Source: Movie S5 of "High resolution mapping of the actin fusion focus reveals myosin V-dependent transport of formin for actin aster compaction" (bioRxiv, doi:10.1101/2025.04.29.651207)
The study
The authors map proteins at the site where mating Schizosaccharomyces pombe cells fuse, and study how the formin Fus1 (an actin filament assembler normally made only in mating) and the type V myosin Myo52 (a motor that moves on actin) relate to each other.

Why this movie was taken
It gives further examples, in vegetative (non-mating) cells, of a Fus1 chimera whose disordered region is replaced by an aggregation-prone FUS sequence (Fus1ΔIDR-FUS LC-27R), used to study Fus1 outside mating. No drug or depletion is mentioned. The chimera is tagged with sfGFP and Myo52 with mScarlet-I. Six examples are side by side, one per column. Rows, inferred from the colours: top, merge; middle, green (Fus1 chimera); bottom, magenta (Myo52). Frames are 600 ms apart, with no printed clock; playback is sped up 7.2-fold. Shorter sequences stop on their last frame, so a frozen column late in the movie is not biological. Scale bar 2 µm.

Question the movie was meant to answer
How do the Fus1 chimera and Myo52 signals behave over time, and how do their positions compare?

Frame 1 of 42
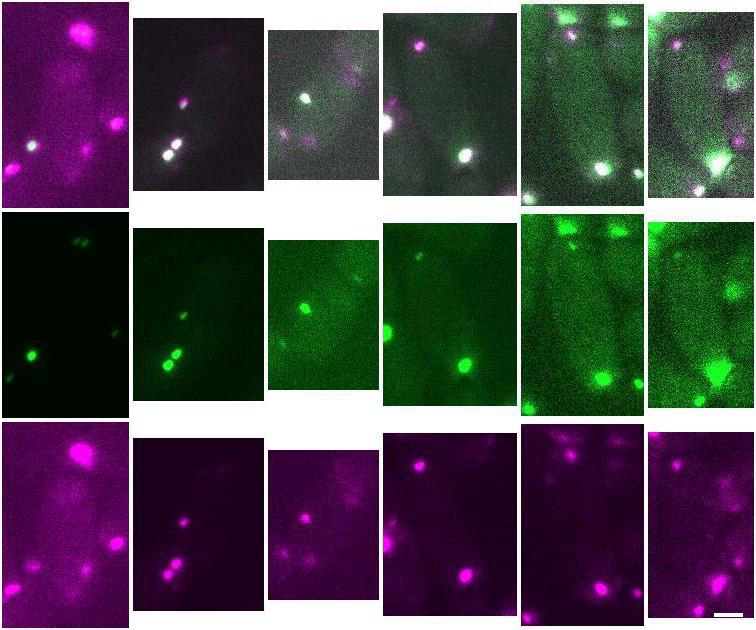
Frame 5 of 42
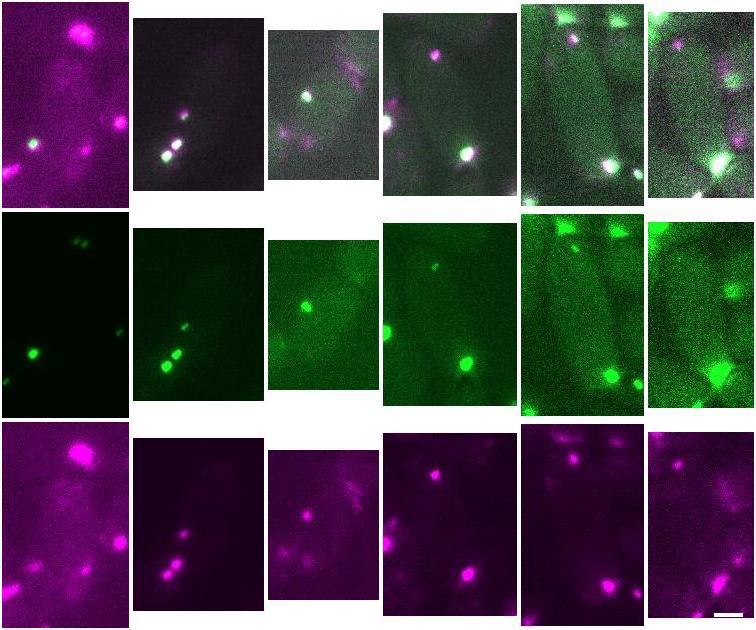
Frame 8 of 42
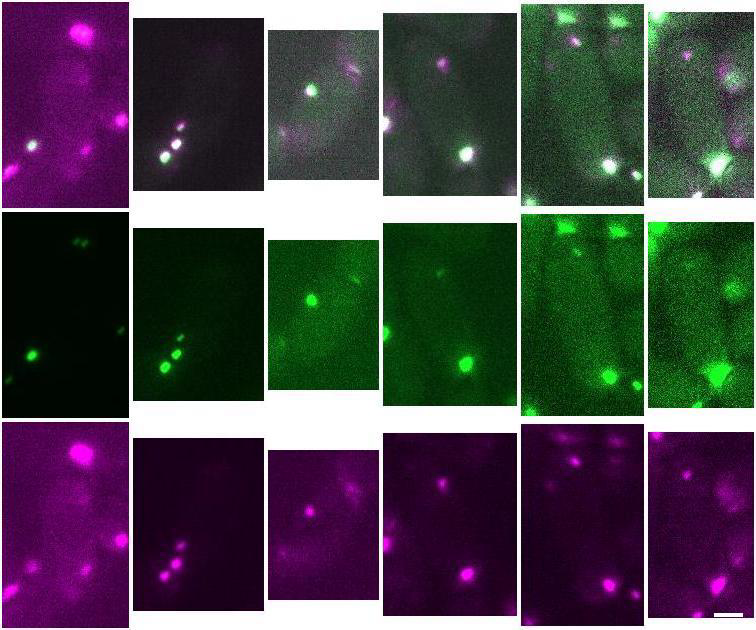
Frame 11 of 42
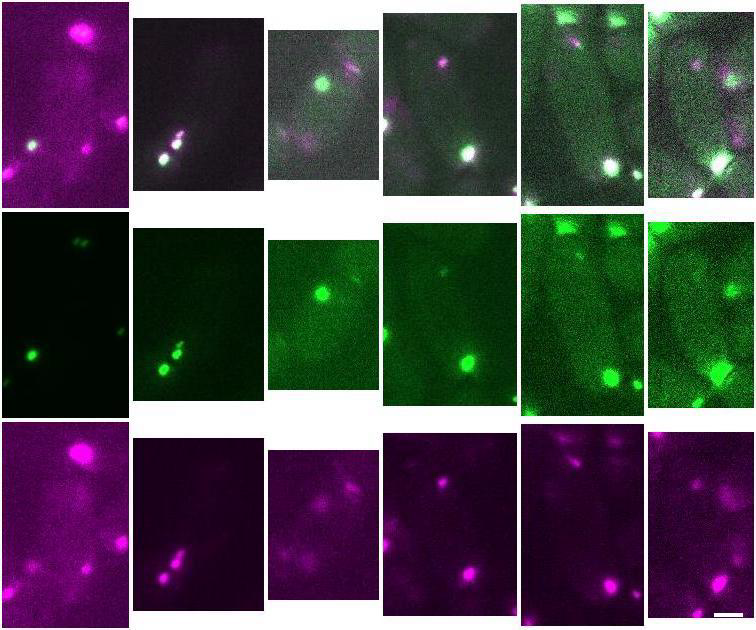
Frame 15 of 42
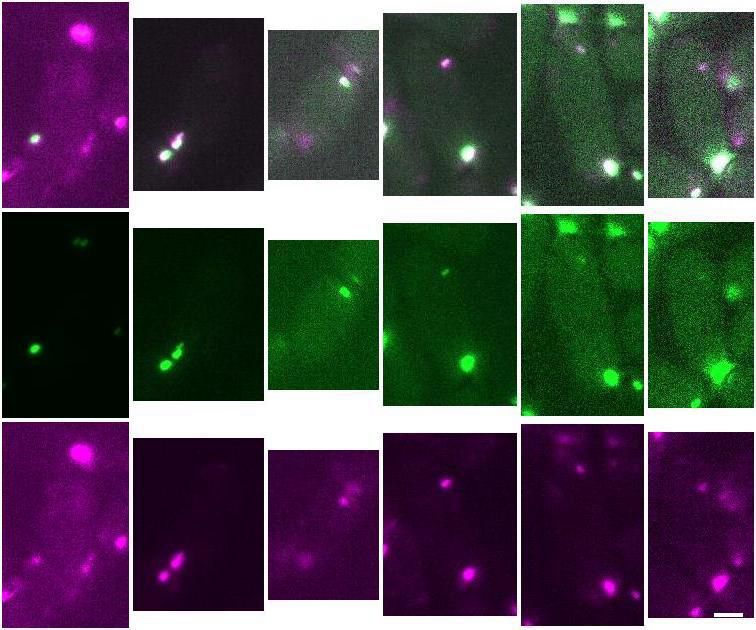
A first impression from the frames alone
Small Fus1–Myo52 clusters tend to travel toward another Fus1 focus, sometimes one that seems to lie across a cell boundary. Seen: the second example's mover runs into a large focus. The fifth's leaves its cell end and advances nearly 4 µm toward the large paired focus. The third's runs to a spot facing another focus, and the sixth's crosses its cell and comes to rest near the compact focus beyond the boundary. Known: Fus1 holds barbed ends and Myo52 walks toward them, so a large focus in the same cell could draw in smaller motor-bearing clusters, a form of search and capture. Inference: this could explain the second and fifth examples, but not the third or sixth if a boundary separates the foci. Those two would need chance, shared cell-end geometry or a contact cue. The examples were selected and cropped, which could create the pattern.

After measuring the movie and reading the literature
Small formin-motor clusters seem drawn to other foci
In non-mating yeast, small clusters of an actin-building protein and its motor sometimes run into a larger cluster in the same cell, as the authors already report; two runs that stop beside a cluster in what looks like a neighbouring cell do not show attraction across the boundary.

Tests that would decide the wider claim, unselected fields with membrane and actin markers, cannot be run here. Those that could be run do not establish attraction.

Fus1 builds actin filaments and holds their growing (barbed) ends; Myo52 walks towards such ends. A cluster carrying both could thus be delivered to a larger Fus1 focus. The first reader saw this in four of six cells, two apparently aiming across a cell boundary.

My first tracking used seeds about 10 px too low; a check repeats it correctly. The runs are real: five movers travel 1.5-2.6 µm net, while reference foci drift at most 0.44 µm. Five of six head within 13 degrees of some focus, but only the second joins one. The fifth travels 2.6, not nearly 4 µm, and remains 4.15 µm short. The third and sixth stop 0.65 and about 0.85 µm from the facing focus without fusing. The first ends 3.7 µm short, and the fourth turns back. Cell outlines suggest that the third and sixth targets lie in other cells, but line profiles do not separate boundary from interior, so that remains a visual judgement.

Headings beat random directions (p = 0.0008). Rod shape could do this alone, since cables and Fus1 foci share the cell axis. Against axis-limited headings p = 0.18; against mirrored headings p = 0.125, five cells. Against my reading, the third and sixth headings deviate 33-34 degrees from the axis, towards the focus. So small a selected sample neither proves nor excludes attraction.

Elsewhere, 0 of 5 tracked movers in S4, S7 and S8 merge, whereas all five cells in S9 and S10, chosen by the authors for convergence, appear to.

The authors already report same-cell convergence with apparent fusion of foci (Fig 5E, S9-S10) and draw Myo52 moving Fus1 along filaments made by other Fus1 (Fig 7). They also show actin and Myo52 dependence. Search and capture is known for cytokinesis nodes (PMC5614989).

What remains new is the approach to a neighbour's focus, in 2 of 6 selected cells. Fus1 made in mitotic cells prefers poles or the division site (PMC9671092), so foci of touching cells may often face each other; that geometry suffices is my inference. The neighbouring focus brightens in both, noisily in the third, but focal plane and stray light are confounded.

Verdict: observation partly confirmed; same-cell part already in the source; trans-boundary steering untested, about 5%.

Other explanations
1. Cell axis and cortical geometry without attraction. For: axis nulls not rejected; Fus1 expressed in mitotic cells prefers a pole or the division site (PMC9671092). Against: ex3 and ex6 deviate about 33 deg from the axis, towards the focus; 5 of 5 mergers in S9-S10. About 80% for ex1 and ex3-6; about 15% for ex2.
2. Selection and cropping. For: control cells give roughly 10-27 long runs per 1000 cells per minute (Fig 5), and six examples are shown. Untestable without raw fields. About 70% that it contributes.
3. Search, capture and pull by the large focus. For: in Fig 5E, S9 and one S10 cell the large focus moves too. Against: in ex2 the near focus drifts only 0.06 µm. About 15% for ex2.
4. Contact cue across the boundary. For: ex6 focus brightens (core about 105-115 to 150-160) as the distance falls from 3.2 to 0.9 µm, and drifts 0.31 µm; ex3 partner rises 40 to 60-95, noisily. Against: n = 2, focal plane and stray light from the approaching mover not separable, boundary unmarked. About 5%.
5. Projection or defocus in widefield (ex3 mover defocuses at frames 9-13). About 15% that it alters a reading.
6. Stage drift: foci drift 0.03-0.44 µm while five movers travel 1.5-2.6 µm net; rejected.

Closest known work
Nearest: the source preprint (10.1101/2025.04.29.651207; opened, passages): same chimera, same motor, same-cell convergence and merger. Left over: only heading statistics and two approaches to a presumed neighbour's focus, neither established.
PMC9671092 (opened, passages): Fus1 in mitotic cells forms a Myo52-recruiting focus at a pole or division site. Same protein and places; no directed runs in the passages read.
PMC5614989 (opened, passages): Search-Capture-Pull-Release, Cdc12 filaments pulled by Myo2. Same logic; different formin, and myosin II at nodes.
PMC2605553 (search listing only): model of For3 cables from cell tips.

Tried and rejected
Needed tests that could not be run: unselected uncropped fields, membrane marker, actin label, focus ablation. Tests that came out against: cytoplasmic line profiles do not separate boundary from interior, so the earlier 'dip' evidence is withdrawn; attraction beyond the cell axis is not significant. Isotropic test (p = 0.0008) rejected as proof of attraction because it ignores cell shape and picks the nearest focus. Earlier seeds wrong (S5 parts), including ex2 focus drift, ex6 '56 to 155' brightening and the ex3 partner track that jumped onto the mover; replaced by a check. Peak-listing script failed. Frozen frames: ex2 analysed to frame 10, ex3 to frame 21.

